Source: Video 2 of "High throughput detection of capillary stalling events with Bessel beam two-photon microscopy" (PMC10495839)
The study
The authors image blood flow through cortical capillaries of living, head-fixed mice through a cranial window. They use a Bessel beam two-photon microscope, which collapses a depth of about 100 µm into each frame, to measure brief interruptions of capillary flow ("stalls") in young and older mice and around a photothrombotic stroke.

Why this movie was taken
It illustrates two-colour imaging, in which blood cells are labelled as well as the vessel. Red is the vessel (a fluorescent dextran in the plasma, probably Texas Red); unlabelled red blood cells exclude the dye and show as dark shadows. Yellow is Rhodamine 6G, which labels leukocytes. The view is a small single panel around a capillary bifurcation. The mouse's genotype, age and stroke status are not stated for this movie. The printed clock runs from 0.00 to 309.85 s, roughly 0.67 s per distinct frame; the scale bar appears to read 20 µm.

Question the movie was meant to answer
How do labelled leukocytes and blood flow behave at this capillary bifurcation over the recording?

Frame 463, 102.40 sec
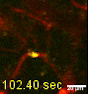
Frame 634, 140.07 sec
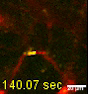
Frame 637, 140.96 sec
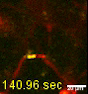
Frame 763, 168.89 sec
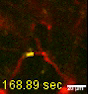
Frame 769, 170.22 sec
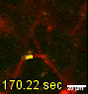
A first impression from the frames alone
Two stagnant segments behind one plug fill oppositely: plasma in the arch, probable red cells in the right limb. Seen: after the leukocyte enters the arch, the right limb darkens starting near the junction and stays dark until release. The arch segment directly behind the leukocyte stays filled with plasma and lengthens as the cell moves on. If red cells were simply queueing behind the leukocyte, this nearest segment should darken too. Inference: the right limb may have its own red-cell plug at its mouth, or passing blood in the left limb and lower-right branch may feed plasma to one dead end and cells to the other. Known: low-flow branches can receive mostly plasma. The notes attribute the dark limb to cells packed behind the leukocyte without resolving this mismatch.

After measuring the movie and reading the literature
White cell plug, trapped red cell next door
While one white blood cell crept along a brain capillary for over two minutes, a short dark gap, probably one or two red cells, sat near the mouth of a neighbouring branch and began to clear in the same frame that the white cell left.

A labelled leukocyte reaches a capillary junction at about 72 s, jumps into the arch at 85 s, creeps along it and is gone at 224.7 s. The reader saw the right limb go dark while the arch behind the leukocyte stayed filled with plasma dye. Everything here is one junction and one plug.

The dark stretch in the right limb is real. About 9 um from the junction the signal fell from 63 to about 26, near background at 22. It was dark in 172 of 172 frames from 110 to 224.5 s, in none of 68 at 27-72 s and in none of 129 after release. The left limb, tested the same way, alternated as flowing blood should.

Two corrections remove most of the puzzle. First, only a short stretch is dark, about 4-11 um from the junction at first and 4-15 um later; the rest of the limb still carries dye. An earlier gap formed there at 86 s, then moved away from the junction at 91-93 s as a second took its place. This fits one or two red cells near the entrance of a nearly static branch, not a packed column. Second, the arch does not stay pure plasma. It does at first (86-91 s), but later the stretch just behind the leukocyte falls to about 0.6 of baseline, while the matching stretch ahead does not dim. Both branches therefore probably hold a few red cells plus plasma in different positions.

Does the leukocyte cause the trapped cell? Not shown. The right limb began to clear in the frame where the leukocyte vanished, but that is one event. Six smaller leukocyte steps had no effect. Most tellingly, the limb was dark near its mouth in 13 of 13 frames at 0-8 s, when the arch was static and held no labelled cell, and limb and arch then restarted in the same frame. So the two branches share restarts (2 of 2 long dark periods) with or without the leukocyte in the arch. Weak flow through linked branches explains this best; that is inference. Red cells are unlabelled and depth is collapsed, so cell identity and connection are untested, and the other movie cannot test them.

The paper presents the movie only as a leukocyte plugging a bifurcation; the figure that links to it shows no frame of it. The nearest paper I opened simulates disturbed flow beside an occluded capillary. What remains new is one in vivo example of where individual gaps sit in two branches of one junction: a modest case of a known kind.

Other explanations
(a) RL has its own trapping site at the mouth, independent of flow in the arch: 14%. For: dark mouth at 0-8 s with no labelled cell in the arch; no response to 6 small leukocyte steps. Against: RL and arch restart together 2/2 times.
(b) Red cells packed along the whole limb: 3%. Against: about 0.6-1.0 signal beyond 16 px.
(c) Local narrowing: 6%. Against: the earlier gap moved at 91-93 s, the later one crept, and the site reopened within two frames; narrowing that helps trapping is not excluded.
(d) Focus, drift, bleaching: 2%. Against: background 21-23 throughout, full recovery, 100-um axial PSF.
(e) Branches overlap but do not join: 5%. For: depth is collapsed. Against: leukocyte signal reached into RL's base at 72-84 s; gaps leave the junction; joint restarts.
(f) Dim stretch behind the leukocyte is compression ringing: unlikely, because with 2 px excluded it appears behind and not ahead; a change in vessel shape or centreline there is not excluded.

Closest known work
Nearest opened: PMC8421069 (passages), simulated single-capillary occlusion: most nearby capillaries lose flow, adjacent branches can reverse or, rarely, stop. Same: a block in one branch disturbs its neighbours. Differs: simulated permanent occlusion, no cell positions behind a creeping leukocyte. Left as new: one in vivo example with cell-scale gap positions in two branches of one junction.
PMC12340613 (passages): capillary stalls and oxygen; says downstream occlusions may disrupt haematocrit by phase separation. No two-branch imaging in the passages read.
PMC8395146 (passages): Rhodamine-6G leukocytes plugging capillaries after haemorrhage; no branch filling in the passages read.
PMC6750893 (opened, a check, only references matched; abstract): red cells balance flow at divergent capillary bifurcations.
Not opened, search openings only: PMC5114676, PMC7571285 (unequal partition in vitro); PMC13351919, PMC11480766 (red cells lingering at bifurcations).

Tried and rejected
Whole-limb packing: rejected by length profiles. Purely plasma arch: holds at 86-91 s, rejected later by the behind/ahead control. One advancing dark front: replaced by discrete gaps. Step-by-step coupling of RL to the leukocyte: 0 of 6 small steps. RL darkening specific to the plug: rejected, since it also occurs at 0-8 s and briefly at 12.6-17.3 s. Focus or bleaching: background steady. Video 1: no label. Literature: 9 searches of open titles and abstracts found no matching two-branch observation, which does not exclude one.

